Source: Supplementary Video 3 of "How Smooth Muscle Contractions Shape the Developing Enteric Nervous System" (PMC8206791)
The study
The authors study the developing enteric nervous system (ENS), a network of ganglia joined by inter-ganglionic fibers in the gut wall, in chicken and mouse embryos. They film live guts during spontaneous contractions of the circular smooth muscle and measure how the network deforms.

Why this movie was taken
The main chicken recordings use older guts (E14); this one examines an earlier stage, E12. It shows an untreated piece of chicken duodenum, stained with the vital dye 4-Di-2-Asp (grey), which marks nerve fibers and possibly glia; staining is less sharp in younger guts. The gut is mounted on a thin glass rod, clear of the dish bottom, in medium at 37°C, and imaged from below by confocal microscopy without z-stacks. Single panel, after an opening title card; the gut's long axis is horizontal. Yellow arrows are displacement vectors from particle image velocimetry (PIV). Methods give 1 image per second and ×4 or ×10 magnification; playback timing and scale are not stated for this file.

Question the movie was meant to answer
How does the myenteric plexus move and deform, along and across the gut, during spontaneous contractions at E12?

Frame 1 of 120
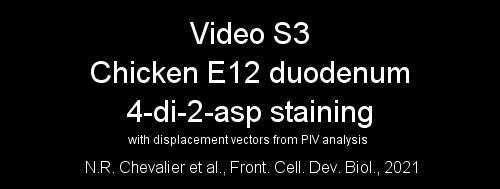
The embryonic duodenum is a tube in which a nerve network is embedded in contracting muscle. The myenteric plexus, built by neural crest cells that colonised the gut, consists of ganglia of neurons and glia joined by inter-ganglionic fibers, and it lies just outside the circular smooth muscle. In younger chick embryos contraction waves are myogenic: they depend on calcium and persist when tetrodotoxin silences neurons (PMC5319669); in embryonic mouse gut, calcium waves also need gap junctions (PMC11458798). At E12, tetrodotoxin left wave number and speed unchanged in jejunum, though it scattered the sites where waves begin (PMC8874353), which could equally be natural drift of the muscle (PMC9465477). The plexus at E12 is therefore probably more a passenger of this motility than its driver.

As circular muscle shortens, it should narrow the tube and pull the attached network with it. The open question is how the network deforms: whether ganglia move closer together around the circumference, and whether tissue is drawn toward or pushed away from the constriction along the gut. 4-Di-2-Asp makes the nerve fibers, and possibly glia, visible, and PIV measures their displacement; mounting on a rod keeps friction with the dish from distorting it.

The movie opens on a title card confirming E12 duodenum, so no tissue is visible yet and the gut's contractile state remains unknown.

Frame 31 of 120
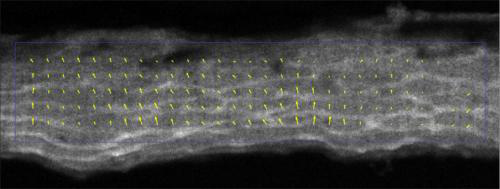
Circular smooth muscle is probably constricting the middle of this segment: the tube is narrower there than on either side, though with no earlier tissue view I cannot say when the narrowing began or which way it travels. The plexus appears as a mesh of wavy, mostly lengthwise strands, consistent with inter-ganglionic fibers, and it moves with the wall. Its displacement is mainly across the gut, with a smaller lengthwise component in places.

Vectors are largest along one side of the tube, especially at the two flanks of the narrowed region, and shrink toward the opposite side. That gradient means the strands are being brought closer together across the gut, as expected if shortening muscle carries an attached network inward. However, most vectors point the same way instead of converging from both sides, so the whole gut is probably also shifting or bending sideways. Near one end the vectors are tiny, suggesting that the wall there is nearly still.

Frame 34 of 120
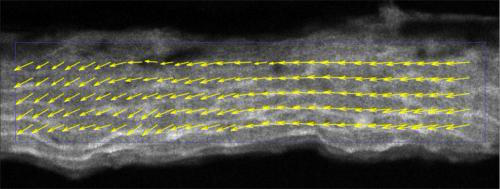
The duodenal segment is now being carried along its own axis, and the plexus goes with it. Lengthwise displacement first stands out at the end that had been nearly still and beside the adjacent flank of the narrowing, then spreads until almost all vectors point the same way. That earlier stillness was only momentary.

While the motion was spreading, the end that moved first was displaced more than the far end, so the network between was probably briefly compressed lengthwise. The vectors then became similar in length, and shared motion like this is mostly translation that barely deforms the plexus. At the far end they tilt sideways, suggesting bending. A constriction beyond the field could be pulling or pushing the segment, though the whole gut could be sliding on its rod; this view cannot separate them.

The wall indentation at that flank has sharpened, consistent with circular muscle still contracting there, but the strands do not clearly converge across the gut.

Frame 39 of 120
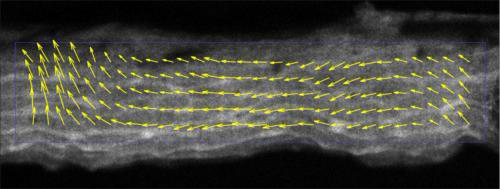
Circular muscle now constricts the duodenum at two places. At the end that began moving first, the wall folds into a new notch that deepens over the interval, and the neighbouring plexus strands swing inward, the shift starting at the edge of the mapped area and spreading several columns inward. All rows there swing almost together, so bending contributes.

The older mid-segment indentation persists, and its flank facing the new notch is starting to draw in. Just there, lower strands approach upper ones by about 2% of their spacing per frame, the clearest squeeze in the field, while vectors on the indentation's other flank briefly tilt outward. Tissue on the notch side slows before tissue beyond the indentation does, so the network is stretched lengthwise where it narrows. Muscle shortening around a nearly incompressible wall should extend it in this way. A rounded pouch is left between the two constrictions.

The notch favours a push in the earlier lengthwise slide, because tissue moved away from where it appeared. At the far end, transverse motion is similar across the width, so it probably reflects bending more than constriction; lengthwise motion fades there, implying compression between it and the middle.

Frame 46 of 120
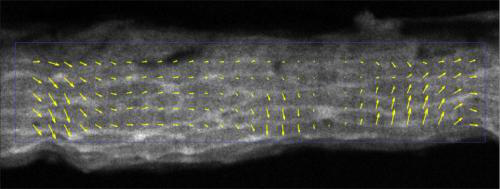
A circular-muscle squeeze travels from the mid-segment constriction toward the end notch, giving the clearest transverse narrowing so far. The flank of the older indentation is drawn in first; then the rounded pouch between it and the notch flattens, and lower strands there move toward the midline while upper strands move to meet them. At the peak they approach by about 6% of their spacing per frame. That convergence, unlike bending or sliding, brings strands closer around the gut.

At the same moment, tissue on either side is displaced in opposite lengthwise directions, so the network stretches by roughly 4% per frame where it narrows. The notch deepens while the earlier slide dies away, and its tissue then moves outward along the gut. The wall there does not re-expand; the notch becomes part of one broad narrowing as the pouch is emptied, which fits contraction better than a retreating fold.

Behind the squeeze, strands on the trailing side of the old indentation drift outward and spread apart, consistent with muscle relaxing after the wave has passed. At the far end a second notch forms and now eases slightly, so the earlier transverse motion there may have included local contraction as well as bending.

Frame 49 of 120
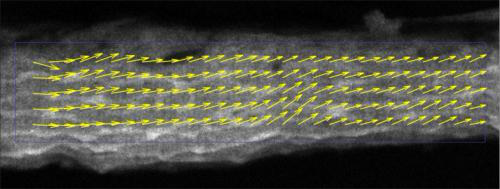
The whole duodenal segment now slides along its axis in the opposite direction to the first slide, and the plexus is carried back toward where it began. This slide begins at the end with the second notch, called the notched end from here on, and runs toward the end where the first notch formed, now the far end. The middle still moves outward and lags at first, so the network between is probably briefly compressed lengthwise. The motion then spreads to the far end and speeds up until lengthwise displacement is nearly uniform, which is mostly translation. A push from beyond the notched end is plausible, but elastic return after the first slide, or the gut slipping on its rod, could look similar.

Within the slide, strands near the mid-segment wall reverse from outward to inward. They move inward slightly more than strands on the opposite side, so a squeeze from one side may be starting. Circular muscle is probably contracting again where the earlier indentation lay, though the wall has not clearly re-indented and bending may contribute. The second notch becomes shallower as it is carried along, consistent with relaxation, while the far end remains narrow after the squeeze that reached it.

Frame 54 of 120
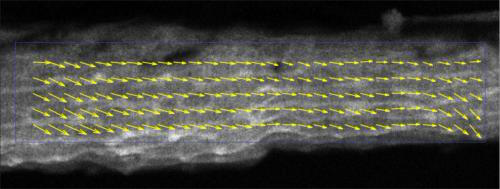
Circular smooth muscle probably does contract again in the middle of the segment, as the last note suspected. Strands near one wall keep rising toward the midline for about two frames, and that wall then draws into a distinct step that remains even as the surrounding tissue moves back. The adjacent strands form a bright, wavy bundle, consistent with crowding of the plexus.

The lengthwise slide continues. Tissue from the old end notch travels somewhat farther than the far end, so the network between them is probably slightly shortened, and the motion is not pure translation. The transverse component then reverses, first at the notched end and soon across the whole segment. Because all rows tilt together at first, this is mainly sideways bending.

By the end, the middle moves almost purely lengthwise, while strands near the lower wall at both ends still move outward more than those opposite. That widens the network there, consistent with relaxation, and the end notch continues to flatten. Displaced lumen fluid could also distend the ends.

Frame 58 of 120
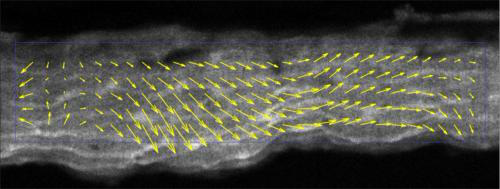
The duodenum now shows a deformation that travels. At the old end notch, strands near the lower wall first surge outward faster than those opposite, widening the network. Over the next two frames this outward motion fades there and reappears farther along, reaching the flank of the mid-segment step. Behind it, upper strands keep moving inward while lower strands reverse to meet them, a transverse squeeze. The outermost tissue then moves away from the rest, so the plexus is probably stretched lengthwise as it narrows, though PIV is least reliable at that edge.

This order fits a contraction wave pushing lumen fluid ahead of it, distending the gut before circular muscle tightens; a travelling bend could contribute, since no new deep notch appears in the lower wall. Strands also widen beyond the step, mostly toward the upper wall, leaving the crowded bundle at the step as a persistent narrowing. Lengthwise motion dwindles toward the far end, so tissue there is probably being compressed along the gut.

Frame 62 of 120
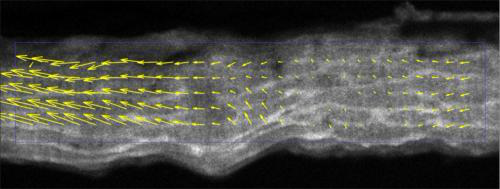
The travelling deformation continues, and a squeeze now follows clearly behind the surge. The outward surge of lower strands fades near the notched end, then reaches the crowded bundle and the tissue just beyond it, widening the plexus there before dying away. Inward motion follows in broadly the same order: lower strands first rise while those above still descend, then the rise reaches the bundle as the surge vanishes. A new indentation deepens in the lower wall behind the surge, between two pouches. Local circular-muscle contraction with distension ahead of it now fits better, though bending may still contribute.

Along the gut, tissue on either side of the new indentation moves apart, so the network stretches by about 4% per frame where strands converge. The slide toward the far end then stops, and the notched end moves back the other way, fastest at its edge and barely in the middle. Lengthening of the squeezed wall could itself push that end back; elastic recoil, or a pull from a contraction outside the field, would look similar. The indentation looks shallower by the end mainly because the pouch on its notched-end side is being drawn in, so this is not evidence that its muscle has relaxed.

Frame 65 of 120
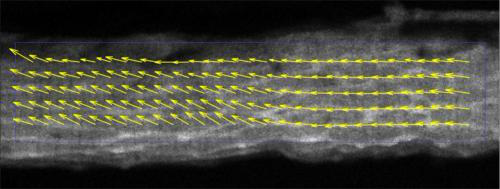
The squeeze moves on toward the middle, and the backward motion recruits the whole duodenal segment. The notched end still moves back fastest at first, while the middle hardly moves, so the plexus between them keeps being stretched lengthwise. The pouch in the lower wall beside the crowded bundle then flattens, its wall coming inward by about a tenth of the gut's width. Lower strands swing inward, most strongly beside the bundle, while upper strands just above briefly drift down to meet them, so the network is squeezed across the gut as it lengthens.

This squeeze comes in sequence after those nearer the notched end, which favours a travelling circular-muscle contraction. The neighbouring indentation disappears mainly because the pouches on both sides come in to its level. Tension straightening a folded wall could still contribute.

The far half then follows, and lengthwise displacement becomes nearly uniform: stretch gives way to translation. Lower strands in the middle still rise faster than those above, so some squeezing remains. The oblique bundle now lies almost along the gut and the step is much shallower, largely because the wall beside it was drawn in, so part of the bundle's crowding was a reversible fold.

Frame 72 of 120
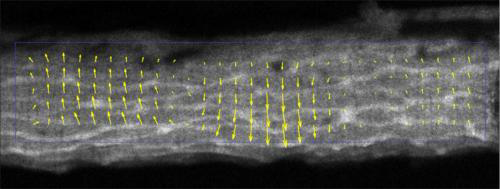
The recoil runs out, and the plexus in the middle of the segment now widens. The whole network is at first carried back almost uniformly. The notched end then nearly stops while the far end keeps arriving, so the tissue between is compressed lengthwise, reversing the stretch that opened the recoil.

As the slide dies away, lower strands around the old step surge outward while those near the upper wall barely move. This gradient spreads the strands apart across the gut, and the step in the lower wall flattens, consistent with circular muscle relaxing there, perhaps helped by lumen fluid. A nearly incompressible wall shortened lengthwise should also bulge.

The tissue toward the notched end meanwhile swings toward the upper wall. Lower strands lead at first, suggesting a brief squeeze, but the rows then move almost together, so bending contributes. These opposite transverse movements could mark contraction beside distension, or a gut buckling as its ends come together. The step's near-disappearance supports a largely reversible narrowing.

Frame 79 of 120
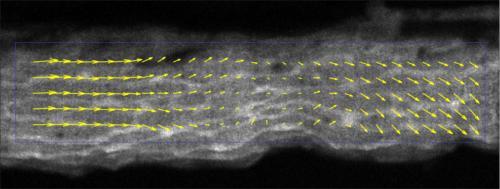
Circular smooth muscle contracts again in the middle of the segment, just where the plexus had been widening. The outward surge of lower strands first shrinks to a few columns, then reverses within about a frame. Strands near the lower wall rise fast while those near the upper wall barely move, and the wall folds into a deep indentation beneath a crowded, arched bundle. At onset the tissue on either side was not being pushed together lengthwise, which favours active contraction over the buckling I considered earlier. Return to the same area suggests a preferred contraction site, though the cause is unknown.

The indentation then holds while a third slide starts at the notched end and accelerates. Because the middle barely follows, the network between is compressed lengthwise; next to the constriction it spreads toward both walls, consistent with bulging or displaced lumen fluid. Beyond the constriction, tissue moves away, stretching the network. By the end, strands on that flank converge, so the squeeze may be spreading that way.

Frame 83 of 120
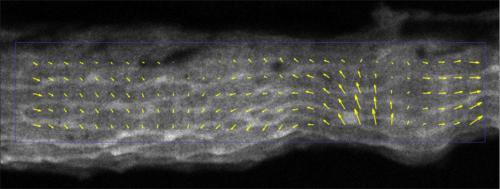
The contraction is now spreading past the mid-segment indentation toward the far end, as the last note suspected. On that flank, strands first surge toward the lower wall, lower ones farther than upper ones, so the network widens. On the trailing side of the surge, lower strands then stall while upper ones keep descending, and next they rise to meet them: a clear transverse squeeze of about 5% per frame. The inward motion becomes mostly one-sided, from the lower wall, and the adjoining wall is drawn in.

Meanwhile a notch deepens at the far end, leaving a rounded pouch between it and the advancing squeeze. This repeats the layout of the first squeeze, when a pouch was emptied between the mid-segment constriction and a notch at this same end. It fits displaced lumen fluid trapped between two contracting zones, although bending adds to the surge.

As the squeeze strengthens, tissue on either side moves apart, stretching the plexus lengthwise. The third slide meanwhile dies away. Behind the constriction, lower strands drift outward and the bundle moves back against tissue still arriving, suggesting relaxation plus lengthwise compression.

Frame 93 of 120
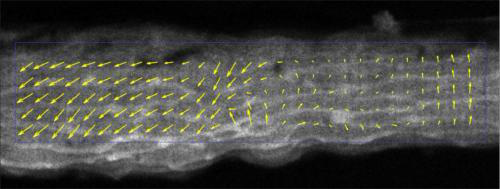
The squeeze runs on to the far end, and then a new deformation starts in the opposite direction. Upper and lower strands briefly converge near the far end and the pouch there flattens, which supports the travelling contraction described earlier. The tissue behind is driven back toward the notched end, moving less there, so the network between is compressed lengthwise. As the squeeze leaves, the far end joins this slide, and then almost all motion stops.

After this pause, mid-segment strands swing toward the lower wall, with upper strands soon following the lower ones, so bending is part of this bulge, and it shifts toward the notched end. Soon lower strands just behind it rise while upper strands descend, and the wall there folds into a notch beside a new pouch. Tissue ahead slides away quickly while tissue behind barely moves lengthwise, stretching the plexus at the squeeze. A circular-muscle wave travelling the other way is probable, again starting in the middle of the segment. In chick midgut at E8 to E12, most waves spread both ways from local origins (PMC8874353). The far end's nearly uniform rise is more likely bending.

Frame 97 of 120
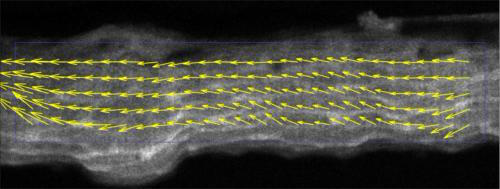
The wave running toward the notched end continues, pushing a distension ahead of it. Lower strands there surge outward farther than upper ones, widening the plexus, while strands just behind rise toward the midline. The gut then swells into a rounded pouch, about a tenth wider than before, with a steep step on its trailing side where strands form a bright oblique bundle. Displaced lumen fluid fits this widening better than bending alone. A hump already present in the opposite wall is carried along and stands out as the flanks narrow, but its peak barely moves outward. The step ends up closer to the notched end, although sliding tissue carries it much of the way.

At first the leading tissue outruns the middle, stretching the network lengthwise. The far half, after a brief, mostly shared sideways swing that suggests bending, then catches up until lengthwise motion is nearly uniform, so stretching gives way to translation.

By the end, lower strands at the notched end rise toward upper ones that move almost straight along the gut, and the wall there is drawn in. The surge has thus become a one-sided squeeze beyond the pouch, possibly local contraction or elastic recoil; PIV is least reliable there, with a few erratic vectors.

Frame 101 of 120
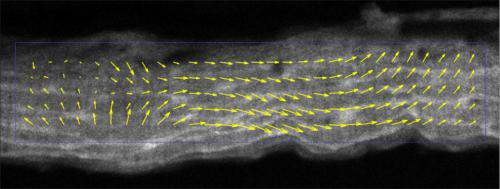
The slide carried by this wave ends within about a frame, and the duodenum recoils toward the far end, squeezing the plexus across the former pouch. The middle and far half reverse while the notched end keeps creeping the other way, so the network at the pouch is stretched lengthwise. About a frame later, lower strands there rise and upper strands just above descend to meet them. The pouch and its step flatten, and the bright oblique bundle swings nearly parallel to the gut.

This two-sided narrowing fits the circular-muscle contraction reaching the tissue it had distended, but tension pulling out a fold would look similar.

Behind the step, lower strands drift outward more than upper ones, widening the plexus, consistent with relaxation or returning lumen fluid. Lengthwise motion weakens toward the far end, so tissue there is compressed, and small notches sharpen in the lower wall, probably partly folding. The far end's shared rise across all rows mainly indicates bending.

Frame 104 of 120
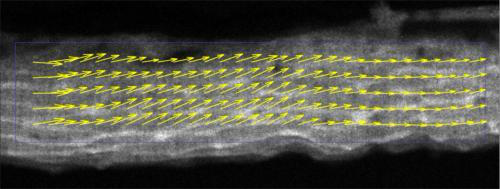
The recoil becomes a renewed slide toward the far end. The notched end reverses and joins it, ending the stretch at the former pouch; motion weakens overall, then accelerates across the whole segment. A spent elastic recoil should keep slowing, so this regain favours a fresh push, probably from a contraction beyond the notched end, though gut slipping on the rod remains possible. By the end that end moves fastest and the far half more slowly, so the plexus is compressed lengthwise; fine wrinkles in its lower wall may be folding from this.

Across the gut, the squeeze of the former pouch continues but fades: lower strands there still rise more than upper ones by the end. Nearer the middle, all rows rise almost together, which is mainly bending. Toward the far end, strands first spread apart and then swing toward the lower wall with upper strands nearly keeping pace, so a brief widening gives way to bending within about a frame and then vanishes. Taken together this looks less like a new travelling squeeze than the end of the old one plus bending, and no deep new constriction has formed.

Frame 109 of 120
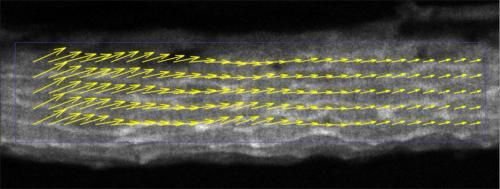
The slide toward the far end continues, and a distension crosses the middle of the duodenum ahead of a one-sided squeeze. Lower mid-segment strands stop rising and dip outward while upper ones still tilt upward, widening the plexus. This widening then moves toward the far end, flattens the folded wall and bundle it reaches, and dies away. Behind it, lower strands near the notched end rise first, more than upper ones, but the rows soon tilt almost together, so bending takes over from squeezing. Distension ahead of a squeeze resembles the earlier probable waves and modestly strengthens the idea of a fresh push, though no deep new constriction forms.

Tissue from the notched half travels clearly farther than the far half, whose motion fades, so the network between shortens lengthwise.

By the end, lower strands beside the notched end level off while upper ones keep rising, a new widening. Just beyond, mid-segment strands converge weakly, possibly early contraction, but this is too slight and recent to be sure.

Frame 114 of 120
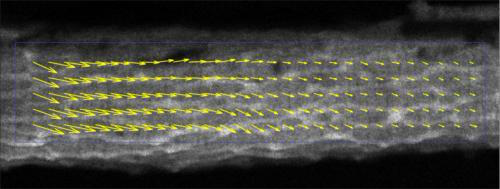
The slide toward the far end gets a strong new burst, peaking about midway and then slowing. The notched end moves much farther than the far half, so the plexus between is compressed lengthwise. A fresh push from beyond the field now looks more likely, because a bright, bent strand bundle resembling the crowded bundles at earlier constrictions is carried in along the lower side. Its contraction is only inferred, since no deep notch is visible.

Across the gut, tissue beside the notched end widens markedly: lower strands swing toward the lower wall well ahead of upper ones, and the gut there becomes about 6% wider and stays so. Shortening along the gut paired with widening across it is what a nearly incompressible wall should do when pushed end-on, and lumen fluid pushed ahead of a contraction would add to it. Lower mid-segment strands first rise more than upper ones, but the motion fades, so the weak convergence I noted earlier did not become a sustained constriction; as the burst slows, they briefly surge outward instead, a smaller widening. The far end's shared tilt indicates bending.

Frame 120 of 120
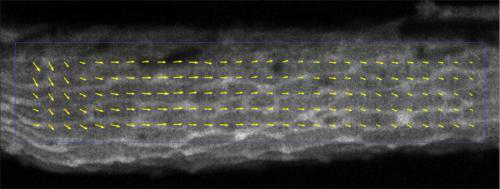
The contraction inferred beyond the field now reaches the notched end, the best support yet for circular muscle having pushed the recent slide. The slide first decays and straightens, and the lower mid-segment surge vanishes. The lower wall at the notched end then curves steeply inward, and the strands there form a crowded, oblique fan like the bundles at earlier constrictions.

At this edge, upper strands descend while lower ones descend less and finally move almost straight along the gut. The plexus is thus squeezed across the gut, here mainly from the upper side, though shared descent shows bending too and PIV is weakest at the margin. Just ahead, lower strands move outward more than upper ones, a slight widening consistent with displaced lumen fluid.

Lengthwise motion is smaller at the squeeze than in the middle by the end, so the network begins to stretch there, while the slower far half is compressed. Another wave toward the far end is probable, but the movie ends before it crosses.

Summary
The E12 duodenum behaves as a soft tube whose plexus is carried and deformed by the wall, probably by circular muscle; chick waves at this age persist without neural activity (PMC8874353). After the title card, the mid-segment is already narrowed (frame 31). The network slides lengthwise (34–39), and a squeeze travels from the mid-segment to one end, the far end, emptying a pouch against a notch there (39–46). A slide in the opposite direction and renewed mid-segment narrowing follow (47–54). A widening followed by a squeeze then travels from the other, notched end to the middle (56–65), and the gut slides back (62–70). A deep mid-segment indentation forms at 74–79 and its squeeze runs to the far end (80–86), again closing a pouch against a notch. After a pause, a probable wave runs from the middle toward the notched end, pushing a pouch ahead of it (92–97), and the pouch is squeezed flat (99–102). A new slide compresses and widens the notched half (104–114), and another probable wave enters there as the movie ends (120). Contraction, fluid displacement and bending overlap throughout. Times are frame numbers because the playback rate is not stated.

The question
Largely answered in kind, not in calibrated size. Across the gut, strands converge during squeezes, at about 4–6% of their spacing per frame at the strongest (frames 45, 64, 82, 101), and spread during relaxation or distension (72, 95, 112), often mainly from one wall. Along the gut, the largest motion is a back-and-forth slide of nearly the whole network (35, 49, 66, 105), which barely deforms it when uniform. Where strands were converging, the network was also stretching lengthwise in about nine of ten places, against about a quarter of places overall; compression occurs elsewhere (78, 112). The plexus therefore deforms in both directions, with narrowing paired with lengthening, and shortening often with widening. Sliding and bending, imaging without z-stacks, missing scale and unreliable PIV at the edges prevent firm total strains, and individual ganglia cannot be followed.

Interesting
The middle of the segment narrows repeatedly (31, 50, 74, 93), and squeezes leave it toward either end. This could be a local origin of waves: in E12 chick jejunum, waves start in restricted zones and mostly spread both ways (PMC8874353), which simulation can reproduce with excitable, refractory muscle alone (PMC9465477). Confidence is low to moderate, as few events were seen, tissue slides past, and one wave came from an end instead. Calcium imaging over many cycles, with tetrodotoxin to silence neurons, would test it.

Deformation is strongest at the lower wall, whose position varies about one and a half times as much as the upper wall's. The wall may be stiffer or muscle weaker on one side, for example near the mesentery. The asymmetry is moderately sure but its cause is not; bending or the rod could create it. Rotating the gut on its rod and refilming would help.

Strands crowd into wavy or oblique bundles at constrictions and realign as the wall flattens (54, 65, 97, 101). Fibers may hold slack that spares them strain. Confidence is moderate for the reversible crowding but low for protection. Tracing single fibers in z-stacks, and measuring their contour length through a cycle, would test this.

